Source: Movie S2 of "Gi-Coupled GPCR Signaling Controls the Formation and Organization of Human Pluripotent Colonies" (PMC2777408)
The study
The authors treat human embryonic stem and human induced pluripotent stem (hiPS) cell colonies with pertussis toxin, which blocks Gi-coupled receptor signalling, and test what this does to the colonies and to the cells' ability to differentiate.

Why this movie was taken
It is part of the check on differentiation. It shows tissue formed from hiPS cells (made from adult human dermal fibroblasts) by way of embryoid bodies, which were grown in suspension and then plated on gelatin-coated dishes. Left panel: control. Right panel: pertussis toxin-treated. The images are greyscale, with no fluorescent marker; the exact imaging mode and day of differentiation are not stated for this movie. Video was captured in real time; the printed clock runs from 00:00:00:00 to 00:00:05:05, apparently hours:minutes:seconds:frames, so about 5 s. Scale bar 200 µm.

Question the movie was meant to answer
Does the differentiated tissue in each panel show any movement over these few seconds, of what kind and where, and how do the control and toxin-treated samples compare?

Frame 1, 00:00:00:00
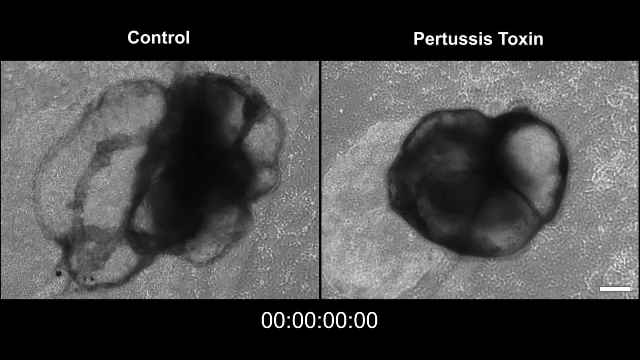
Each panel holds a plated embryoid body, an aggregate of hiPS cells that has left pluripotency and begun forming mixed tissues. Cells have probably spread from it over the gelatin as the textured layer around its base. In the control, thin-walled, translucent sacs surround a core dense enough to block the transmitted light. The toxin-treated body is more compact, about 1.2 mm across against roughly 1.6 mm, but it too is divided by dark walls into chambers. The sacs are probably fluid-filled cysts lined by epithelium, as in other embryoid bodies; both samples have therefore built multicellular architecture, although shape alone cannot identify cell types, and one body per condition cannot tie the size difference to the toxin.

Pertussis toxin ADP-ribosylates Gαi, so receptors can no longer activate Gi. The test is whether cells deprived of that signal still make functional tissue. Cardiomyocytes would be the telling product: in other cultures they fire spontaneously, calcium enters and triggers further release from internal stores, and actomyosin shortens, pulling coupled neighbours in rhythm. Gi tunes that rate but is not part of the contractile machinery. A single still cannot show beating; the evidence would be repeated, recoiling displacement of the walls or core, as opposed to steady drift.

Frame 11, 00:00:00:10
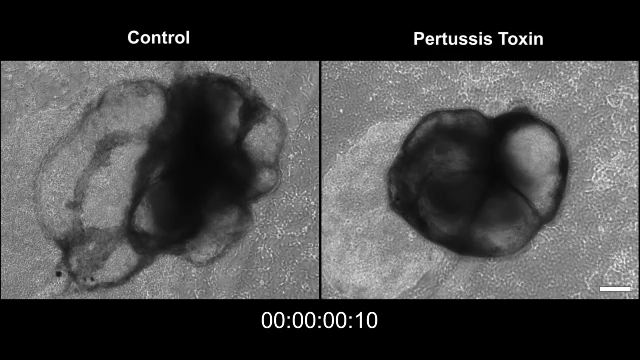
The control tissue is caught in the middle of a contraction. The band of cells crossing its large thin-walled sac is already pulled about 20 µm toward the sac's base when recording starts. It holds for about a tenth of a second, then springs back, most of the way within about 0.2 s, and the sheet at its lower end and the edge of the dense core return with it. Its onset lies before the movie.

A second site then fires. From about 00:08 the dark knot of tissue beside the upper core, with the strand hanging from it, shifts roughly 20 µm toward the core, narrowing the translucent window between them. The band is nearly at rest by then, so the knot is not simply being dragged. The surrounding cell layer stays fixed, which rules out drift of the dish, and movement this local within a fraction of a second is too fast for crawling or growth. Coupled contractile cells, probably cardiomyocytes, would explain it: calcium rises, actomyosin shortens, and passive cyst walls are tugged along. The knot could be excited from the band after a conduction delay of at least 0.3 s, or have its own pacemaker.

The toxin-treated body stays still until the last frame or two, when the outline of its dense half starts to shift slightly. That is too little yet to call a contraction.

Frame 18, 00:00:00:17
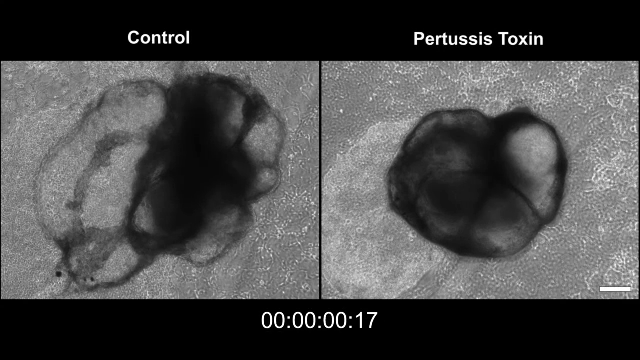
The toxin-treated tissue contracts at two sites, one after the other. Its dense half goes first: from about 00:12 its outer contour draws in, its partitions shift and the lower chamber darkens, peaking at 00:13 and mostly released within a further tenth of a second. The clear chamber's wall bulges slightly outward at this moment, as it would if the squeezed half pushed fluid or tissue against it. Then, from 00:15, that wall pulls inward by about 12 µm, thickening its dark lining and narrowing the lumen, while the body's lower contour bulges outward by a few micrometres.

The two regions move in opposite phase within a nearly constant frame, so each has its own contractile cells and displaced fluid probably couples them mechanically. The wall fires about 0.12 s after the dense half, which fits excitation spreading from one to the other, although two separate pacemakers are also possible. Tissue deprived of Gi signalling can therefore shorten and, in its dense half, already release.

In the control, the knot and strand ease back outward almost completely and the window reopens, completing a twitch; probably calcium is cleared and stretched tissue recoils. The two bodies are separate samples, so their relative timing means nothing.

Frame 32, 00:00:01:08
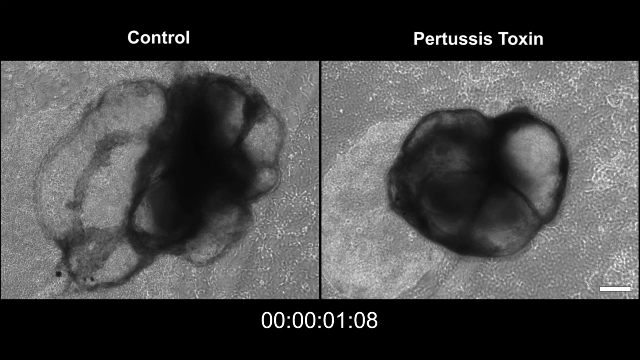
The toxin-treated tissue relaxes early in this interval and then fires again elsewhere. The lining of the clear chamber draws back outward within about the first 0.2 s, the lumen widens, the adjacent outer contour fills out, and the wall then rests for most of the remaining time. This supplies the recoil missing so far at the wall: probably calcium is pumped back into stores, cross-bridges detach, and the stretched wall and displaced fluid restore the shape.

In the last frame or two the dense half starts a second contraction. Its outer contour draws in and its partitions shift again, about 0.83 s after its first onset. Repetition at the same site, with a full release between, makes spontaneous beating the best reading for tissue without Gi signalling. The clear chamber's wall is pressed slightly outward again, so it is not yet taking part.

The control's knot, strand and band stay at rest, a pause between twitches.

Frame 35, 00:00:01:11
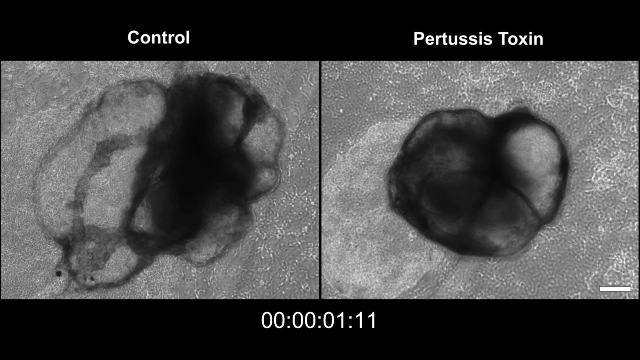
Both bodies are contracting. In the control, the band across the large sac fires at the very end of the interval: its thicker upper patch drops almost 20 µm toward the sac's base in about one step, matching the position it held when the movie began, and the sheet at its lower end and the core edge start to follow. The onset comes a little under a second and a half after that first pull was seen. Contractile cells in the band have probably been reactivated by a local pacemaker, with the compliant cyst wall and the core drawn after them; the surrounding cell layer stays fixed. The knot and strand beside the upper core make no clear pull.

In the toxin-treated body, the dense half is at the height of its second contraction. Its contour is drawn in, its partitions are shifted and the lower chamber is darkened, while the clear chamber's wall is pushed slightly outward. After the first contraction of the dense half the wall had pulled inward about 0.12 s later; this time that delay has already passed without a pull. If the wall is excited from the dense half, conduction is now slower or has failed.

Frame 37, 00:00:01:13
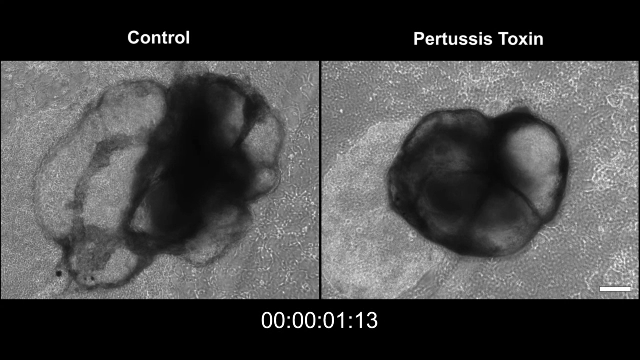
The toxin-treated dense half is relaxing from its second contraction. Over less than a tenth of a second its contour and partitions return almost to rest and the lower chamber brightens again, so cells that cannot signal through Gi complete both phases a second time at this site. The clear chamber's wall, pressed slightly outward, settles back too; it has not pulled inward.

In the control, the upper patch of the band stays fully drawn toward the base while the rest catches up. The sheet at its lower end and the edge of the dense core roughly double their displacement, to about 10 µm, and the sac's outer wall bulges outward by about 7 µm. The pull therefore appears first in the upper band and reaches the lower sheet and core within about a tenth of a second. Activation may be spreading along coupled cells, or the early-shortening cells may be dragging slacker tissue after them; the bulging wall suggests fluid in the sac being squeezed. The knot and strand beside the upper core remain quiet.

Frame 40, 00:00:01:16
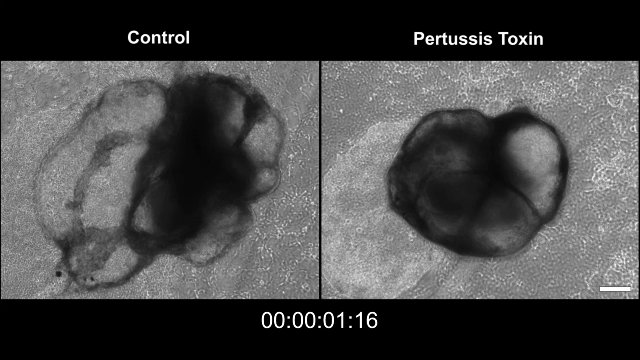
The control's band is relaxing, and it recovers most of its length within this interval. It holds at first; then, in roughly the last tenth of a second, its upper patch springs back from nearly 20 µm of displacement to about 2 µm. The lower sheet and the core edge follow a little later and still keep about a third of their displacement. This repeats the recoil seen at the start of the movie, so shortening and release of the band is now an observed cycle. Probably calcium is cleared and cross-bridges detach, and the stretched cyst wall and displaced fluid carry the tissue back. The core and lower sheet lag on release as they did on the pull, as a passive load or later-activated tissue would.

The toxin-treated body is essentially still. Its dense half has finished its second contraction and its clear chamber stays open, so both sites are resting; no inward pull of the wall has yet followed that contraction.

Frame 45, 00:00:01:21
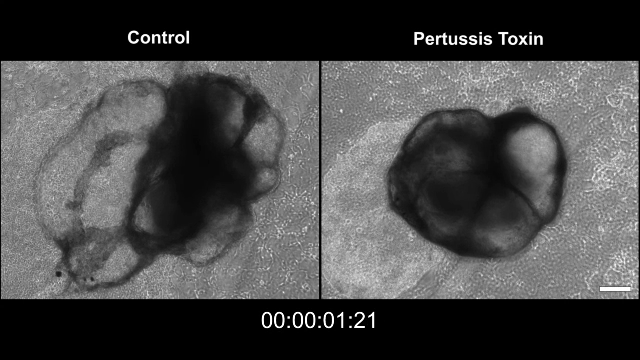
The toxin-treated tissue has begun a second contraction of its clear-chamber wall. After a fraction of a second of stillness, the outer side of the chamber pulls inward by about 15 µm in the last two frames: its dark lining thickens into the lumen, the lumen narrows and the adjacent outer contour is drawn in. The body's lower contour bulges outward by about 5 µm at the same moment, probably as fluid is displaced from the squeezed chamber, while the surrounding cell layer holds.

The earlier inward pull began about 1.2 s before, so one contractile region is being reactivated, probably through a fresh calcium rise in coupled cardiomyocyte-like cells. The dense half is silent now; its own second contraction began about half a second earlier. If that is the trigger, excitation has taken roughly four times as long to arrive as after the first contraction, when the wall followed by about 0.12 s. The wall could instead be keeping its own, slower rhythm. Either way, two sites beat in tissue without Gi signalling.

In the control, the last traces of the band's recoil fade and the knot beside the upper core stays quiet.

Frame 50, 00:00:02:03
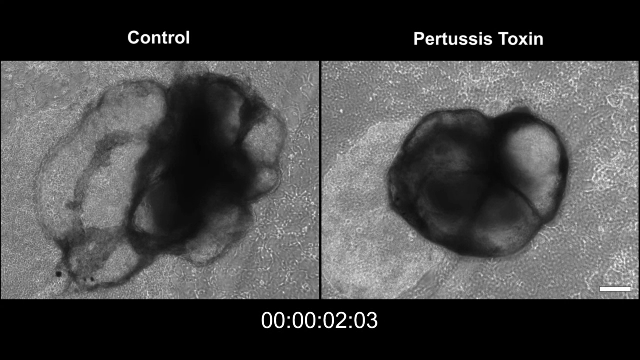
Both bodies change state here. The toxin-treated wall beside the clear chamber completes its second cycle: its lining draws back, the lumen widens and the outer contour returns to its fuller curve, all within about 0.2 s, against a pull that took about two frames. Fast shortening with slower return fits cardiomyocyte-like cells, in which calcium removal and cross-bridge detachment probably let the stretched wall and displaced fluid push outward.

In the control, the knot and strand beside the upper core fire a second time. In the last frame or two they jump about 20 µm toward the core, most of the excursion of their first twitch, and the window narrows sharply. This comes about 1.8 s after that twitch and roughly 0.67 s after the band's last onset. Earlier in the interval, at 01:22–02:00, a small patch about 0.1 mm wide on the wall of the sac below the core also changes briefly and recovers, about half a second after the band's onset and with the band at rest. It is probably another small group of contractile cells. Either several pacemakers coexist, or excitation from the band reaches these sites late. The band itself stays quiet.

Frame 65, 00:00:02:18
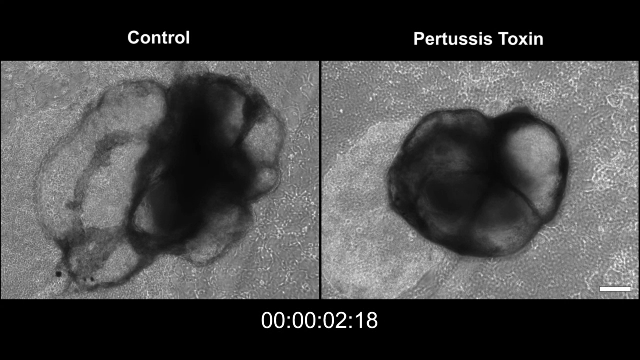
The toxin-treated dense half beats a third time, and the clear chamber's wall does not follow. From 02:05 the dense half's contour draws in, its partitions shift and the lower chamber darkens; all are back near rest about 0.2 s later. The onset comes roughly 0.88 s after the second, close to the first spacing of 0.83 s, so this site is keeping a steady rhythm near 70 beats per minute. The clear chamber's wall is only pushed slightly outward, then rests for the remaining third of a second.

The wall has pulled after the first two dense-half beats, with delays of about 0.12 s and 0.5 s, and now about 0.54 s has passed without a pull. A lengthening delay followed by a missed response is what conduction through partly recovered cardiac tissue produces, as in Wenckebach block in the heart. That would be an inference from motion here; a separate, slower wall pacemaker would also fit.

In the control, the knot and strand reach their full inward position early, then recoil outward almost completely within about a quarter of a second of their peak, and the window reopens. Their second twitch is therefore confirmed. The band across the large sac rests throughout.

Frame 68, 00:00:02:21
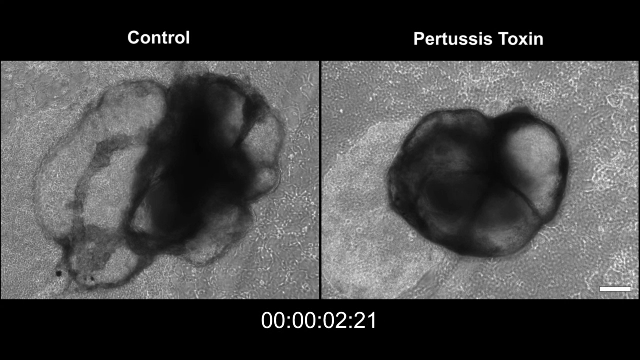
The control's band has fired again, its third pull counting the one in progress when the movie began. The tissue rests until about 02:19, when the upper patch of the band makes a first partial shift; at the end of the interval it is fully drawn, almost 20 µm toward the sac's base. The sheet at its lower end and the core edge move only with that second step. The upper band again leads, as in the previous pull, which places the earliest shortening there and lets the sheet and core follow, by spread of activation or by being dragged. The sac's base edges slightly up toward the band, so the two ends draw together, favouring shortening within the band over a simple tug from the core. The surrounding cell layer holds.

The onset comes about 1.4 s after the last one, in line with the earlier spacing, so pacemaker-driven reactivation of coupled, probably cardiomyocyte-like cells is the likely cause. With full recoils already seen between pulls, beating is the best reading in the control as well.

The toxin-treated body is at rest at both of its sites, between beats of its dense half.

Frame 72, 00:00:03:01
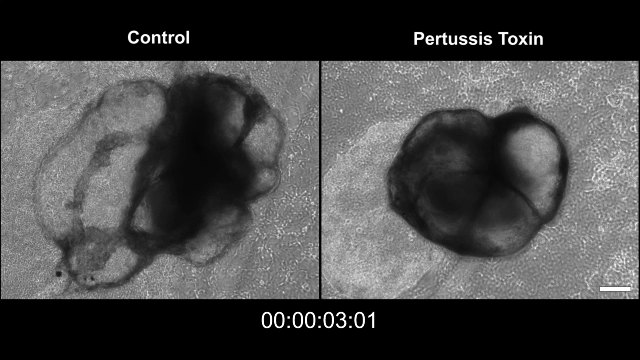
The control's band is releasing from its third pull. It holds for about a tenth of a second, then the upper patch springs back, recovering about three quarters of its displacement by the end. The sheet at its lower end and the edge of the core reach their peak slightly later and are still well displaced, so the lower tissue again trails the band. Probably calcium is being cleared from the coupled, cardiomyocyte-like cells of the band while the stretched cyst wall springs back.

The far side of the control moves with the same beat. The sac below the core and the small cyst beside it are drawn a few micrometres toward the contracting side and start to return as the band lets go. They share the core's motion and timing, so this is best read as passive dragging, not a beat of their own. The knot beside the upper core shows no twitch of its own so far.

The toxin-treated tissue stays relaxed, with its clear chamber open. Its dense half last fired about 0.8 s ago, so its next beat is due.

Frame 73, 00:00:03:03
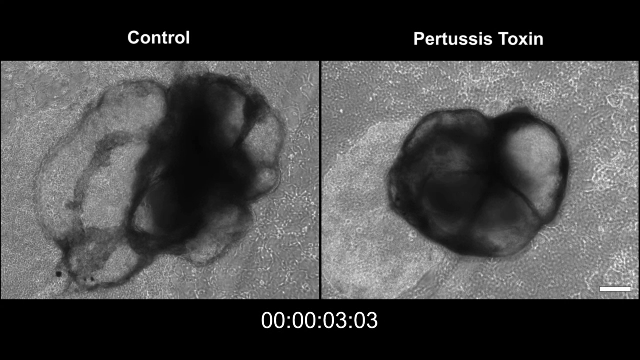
The toxin-treated dense half has fired its fourth contraction. In a single frame its outer contour draws in, its partitions shift and the lower chamber darkens, reaching most of the displacement seen in its earlier beats. The onset comes about 0.9 s after the third, so the rhythm of this site holds at near 70 beats per minute without Gi signalling. Coupled, probably cardiomyocyte-like cells in its wall or partitions have been brought to threshold again, and actomyosin is squeezing the chambers they surround.

The clear chamber's wall is pushed slightly outward, as in each earlier beat of the dense half, and has not pulled inward. It missed the last beat, so it has now rested for about 1.3 s since its own last onset; if excitation reaches it from the dense half, recovered tissue should conduct promptly this time.

In the control, the band and sheet complete most of their return from the third pull. The knot beside the upper core stays at rest.

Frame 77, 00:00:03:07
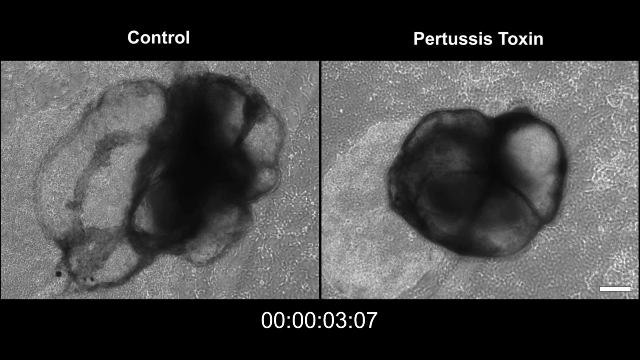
The toxin-treated dense half completes its fourth beat, and the clear chamber's wall answers with its third. The dense half peaks one frame into the interval and then relaxes, its contour, partitions and lower chamber returning nearly to rest. As it lets go, the outer lining of the clear chamber thickens inward in about one step at the very end, the lumen narrows and the adjacent outer contour is drawn in. The surrounding cell layer holds.

The wall follows the dense half by about 0.17 s. After the first two beats it followed by about 0.12 and 0.5 s, and after the third not at all, so the delay has become short again after the missed beat. That reset is what Wenckebach-type conduction predicts: a rest lets the connecting cells recover and conduct quickly. The wall's own intervals, about 1.2 and 1.5 s, are less even than the dense half's, which also suits a driven site better than a steady independent pacemaker, though neither reading is proved.

Rhythmic contraction without Gi signalling is now well supported at both sites. In the control, the band and sheet settle to rest and the upper knot makes no twitch.

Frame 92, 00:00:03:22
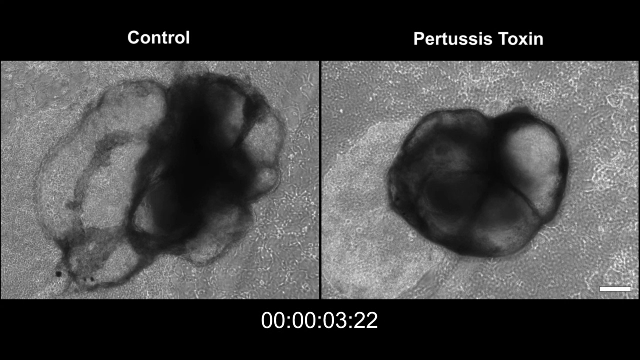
The toxin-treated wall finishes its third contraction and enters a rest phase. The inward pull still grows for a frame or two, to about 13 µm, then the lining draws back, the outer contour fills out and the lumen reopens, all within about a quarter of a second. The lining and lumen regain their earlier appearance, so the release is complete. Probably calcium falls, cross-bridges detach, and the stretched wall and displaced fluid restore the shape. Three shortening and release cycles at the wall, and four in the dense half, now show that this tissue beats without Gi signalling. The body is quiet for the last third of a second, apart from a slight shift in the dense half's contour in the final frame.

The control is quiet throughout. Its band rests, as expected about 1.1 s after its last onset. Its upper knot is more informative: it twitched about 0.67 s after the band's second pull, and at least 0.3 s after the first, but has made no twitch at all after the third. Excitation may have failed to reach it this time, again after a lengthened delay, or the knot may have its own, slower pacemaker.

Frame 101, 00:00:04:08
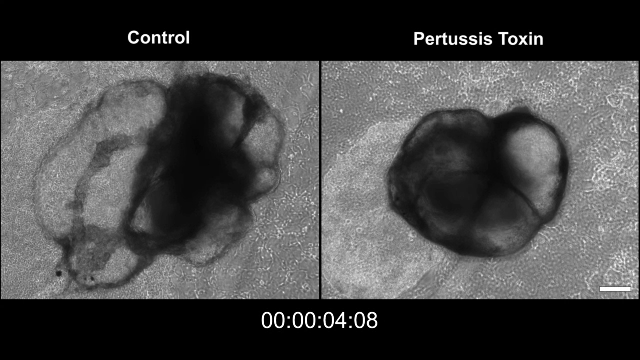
Both samples beat in this interval. The toxin-treated dense half fires its fifth contraction: from about 03:23 its contour draws in, its partitions shift and its lower chamber darkens, peaking at 04:01 and back at rest by about 04:03. It comes roughly 0.88 s after the fourth, so the rhythm is steady. The clear chamber's wall is only pushed outward and makes no early pull. Over the four earlier beats, the darkening of the lower chamber has accompanied each dense-half contraction, so it is a useful sign of this site, not of the wall.

The control's band then fires its fourth pull at the end. The upper patch shifts first and one step later is fully drawn, almost 20 µm toward the sac's base, with the lower sheet and the core edge following. Spacing between the band's visible onsets is about 1.3–1.5 s, near 1.4 s on average or about 42 beats per minute, which favours a steady pacemaker triggering coupled, probably cardiomyocyte-like cells. The toxin-treated wall is similar at about 1.2–1.5 s, while its dense half is faster, near 0.88 s. With one body each, that difference cannot be assigned to lost Gi signalling.

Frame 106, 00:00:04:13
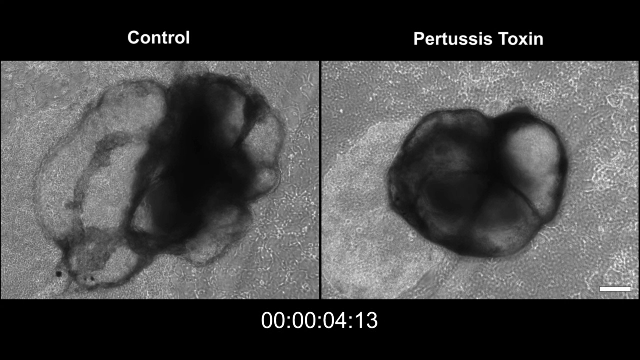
The control's band is releasing from its fourth pull while the toxin-treated wall begins its own fourth. In the control, the upper patch holds for about a tenth of a second, then springs back and recovers most of its displacement; the lower sheet and core edge peak slightly later and are still well displaced, as in the earlier cycles. The sac below the core and the small cyst beside it are again shifted with the core and start back with it, which favours passive dragging over a beat of their own. This partial return after a short hold fits calcium clearance and elastic recoil in coupled, probably cardiomyocyte-like cells. The upper knot is not yet twitching.

In the toxin-treated body, the wall stays relaxed until the last frame, when the outer lining of the clear chamber starts inward. This comes about 1.25 s after its third onset and about 0.54 s after the dense half's fifth beat, with the dense half silent. The long delay repeats the one before the wall's second pull, and again follows a beat that was answered quickly, so the sequence of short delay, long delay is occurring a second time.

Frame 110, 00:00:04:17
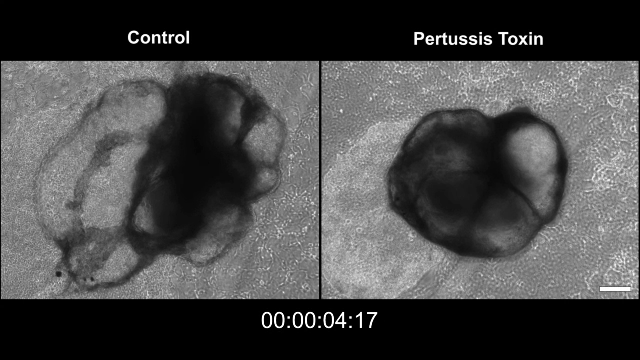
The toxin-treated wall is in its fourth contraction. The outer lining of the clear chamber is drawn in by about 13 µm in the first half of the interval, the lumen narrows and the body's lower contour bulges outward by about 4 µm as fluid or tissue is displaced; by the end the wall has just begun to release. The dense half stays relaxed, so the wall is shortening by itself about half a second after that region's last beat. Four pulls at intervals of about 1.2, 1.5 and 1.25 s make continued beating without Gi signalling clear at this site.

In the control, the band and sheet finish their return to rest and the sac below the core settles with them. At the end of the interval the knot and strand beside the upper core start a third twitch: the knot's core-facing edge jumps inward by about 11 µm, the strand broadens and the window narrows. This comes about 0.42 s after the band's fourth onset. The knot followed the band after at least 0.3 s, then 0.67 s, then not at all, and now with a shorter delay again. That order fits conduction from the band that tires, fails once and recovers, although chance timing of a separate pacemaker cannot be excluded.

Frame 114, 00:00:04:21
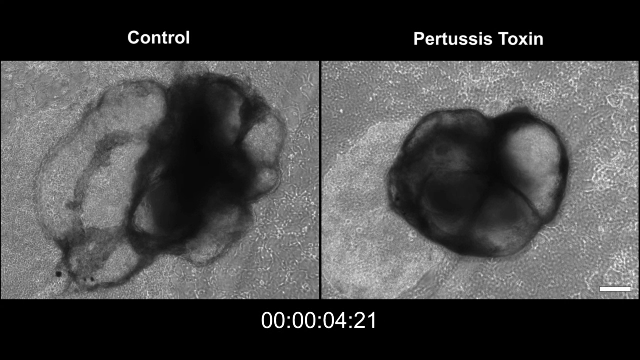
The toxin-treated body switches sites again. The clear chamber's wall completes its release from the fourth contraction in about the first tenth of a second, its lining drawing back and the lumen reopening. Immediately afterwards, from about 04:20, the dense half fires its sixth beat: its contour draws in, its partitions shift and the lower chamber dims, while the wall is pushed slightly outward. This comes about 0.83 s after the fifth, so the dense half has stayed near 70 beats per minute throughout. The wall has only just relaxed, so its cells, or those connecting it to the dense half, may still be refractory.

In the control, the knot and strand reach the peak of their third twitch, about 20 µm toward the core, and begin to ease back at the end. The small patch on the wall of the sac below the core also moves from 04:19, as it did once before. Both times it moved about half a second after the band's onset, first shortly before the knot fired and now just after it. It therefore does not depend on the knot, and is probably another small contractile focus that answers only some of the band's beats. The band rests.

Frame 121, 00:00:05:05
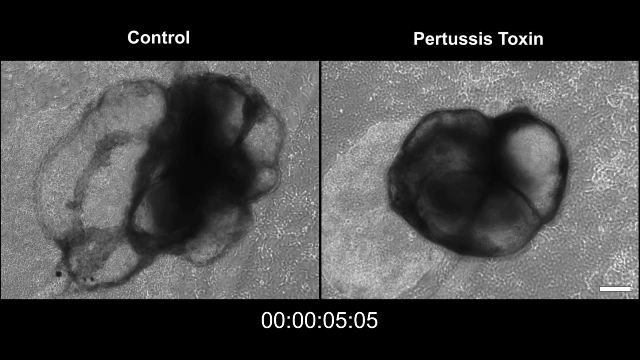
The toxin-treated dense half finishes its sixth beat and the body ends the movie at rest. Its contour, partitions and lower chamber reach their peak shift early in the interval and return by about 05:01. The clear chamber's wall is only pushed outward and makes no pull in the 0.38 s after that beat's onset. After the first, second, fourth and fifth dense-half beats it followed by about 0.12, 0.5, 0.17 and 0.54 s, and after the third not at all. A second miss would complete the pattern, but a delay of half a second would still fall beyond the end, so this one is undecided.

In the control, the knot and strand recoil outward almost completely, confirming their third twitch, and the small patch on the lower sac recovers. The band rests about 0.9 s after its fourth onset, its next pull not yet due.

Overall, each body has at least two contractile sites that shorten and release repeatedly. The control's band pulled four times and its knot three; the treated dense half beat six times and its wall four. Blocking Gi signalling therefore did not prevent beating tissue from forming, though cardiac identity remains an inference from motion.

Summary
Each plated embryoid body has formed chambers, probably fluid-filled and epithelium-lined, with contractile tissue in some walls and partitions. These cells are probably cardiomyocytes: spontaneous firing would raise calcium, actomyosin would shorten, and stretched walls and displaced fluid would restore shape.

In the control, the band crossing the large sac is already contracted when the movie starts, then pulls again at about 01:11, 02:19 and 04:07. Each time its upper patch moves almost 20 µm, drags the lower sheet and the core edge after it, and springs back within about 0.3 s. The knot beside the upper core twitches about 20 µm toward the core at about 00:08, 02:02 and 04:17, with full recoil. In the toxin-treated body, the dense half contracts at about 00:12, 01:08, 02:05, 03:03, 04:00 and 04:20, and the clear chamber's wall pulls inward at about 00:15, 01:20, 03:07 and 04:13, each with release. The surrounding cells stay fixed, so drift, crawling or growth does not explain these movements. Pertussis toxin stops receptors from activating Gi but leaves the contractile machinery intact. In mouse embryoid bodies it likewise removed Gi-driven slowing without stopping spontaneous beating (PMC8721037).

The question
Both samples show local, repeated twitches with recoil, best read as beating. The control's band beats about every 1.4 s (near 42 per minute) and its knot at uneven intervals of about 1.8 and 2.6 s. The treated dense half beats about every 0.87 s (near 70 per minute) and its wall every 1.2–1.5 s. Neither panel stops beating.

The movie answers clearly that both move, and where. It compares them only partly: the treated body contains the fastest site, but one body each over five seconds cannot tie rate, force or regularity to the toxin. Onset times are good to about 0.04–0.08 s. Cardiac identity is inferred from motion alone.

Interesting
The treated wall follows the dense half's successive beats by about 0.12 s, 0.5 s, not at all, 0.17 s and 0.54 s; the sixth beat is unanswered when the movie ends. Lengthening delay, a dropped response and a reset resemble 3:2 Wenckebach conduction through a poorly coupled bridge. Confidence is moderate, because a second pacemaker running at two thirds of the rate would look similar. Calcium or voltage mapping over minutes, with gap-junction block or a cut between the sites, would separate them.

The control shows a similar order: the knot follows the band by at least 0.3 s, then 0.67 s, not at all, then 0.42 s. If both are conduction block, it is a feature of such tissue and not of Gi loss. Confidence is low to moderate, with one full sequence. Mapping many control and treated bodies would test it.

A small patch on the sac below the control's core moved at 01:22 and 04:19, about half a second after the band's onset each time, but not after its other two pulls seen. It may be a third focus answering alternate beats. Otherwise that sac and the neighbouring cyst move in step with the core, as passively dragged tissue would. Two events give low confidence; calcium imaging with troponin staining would help.

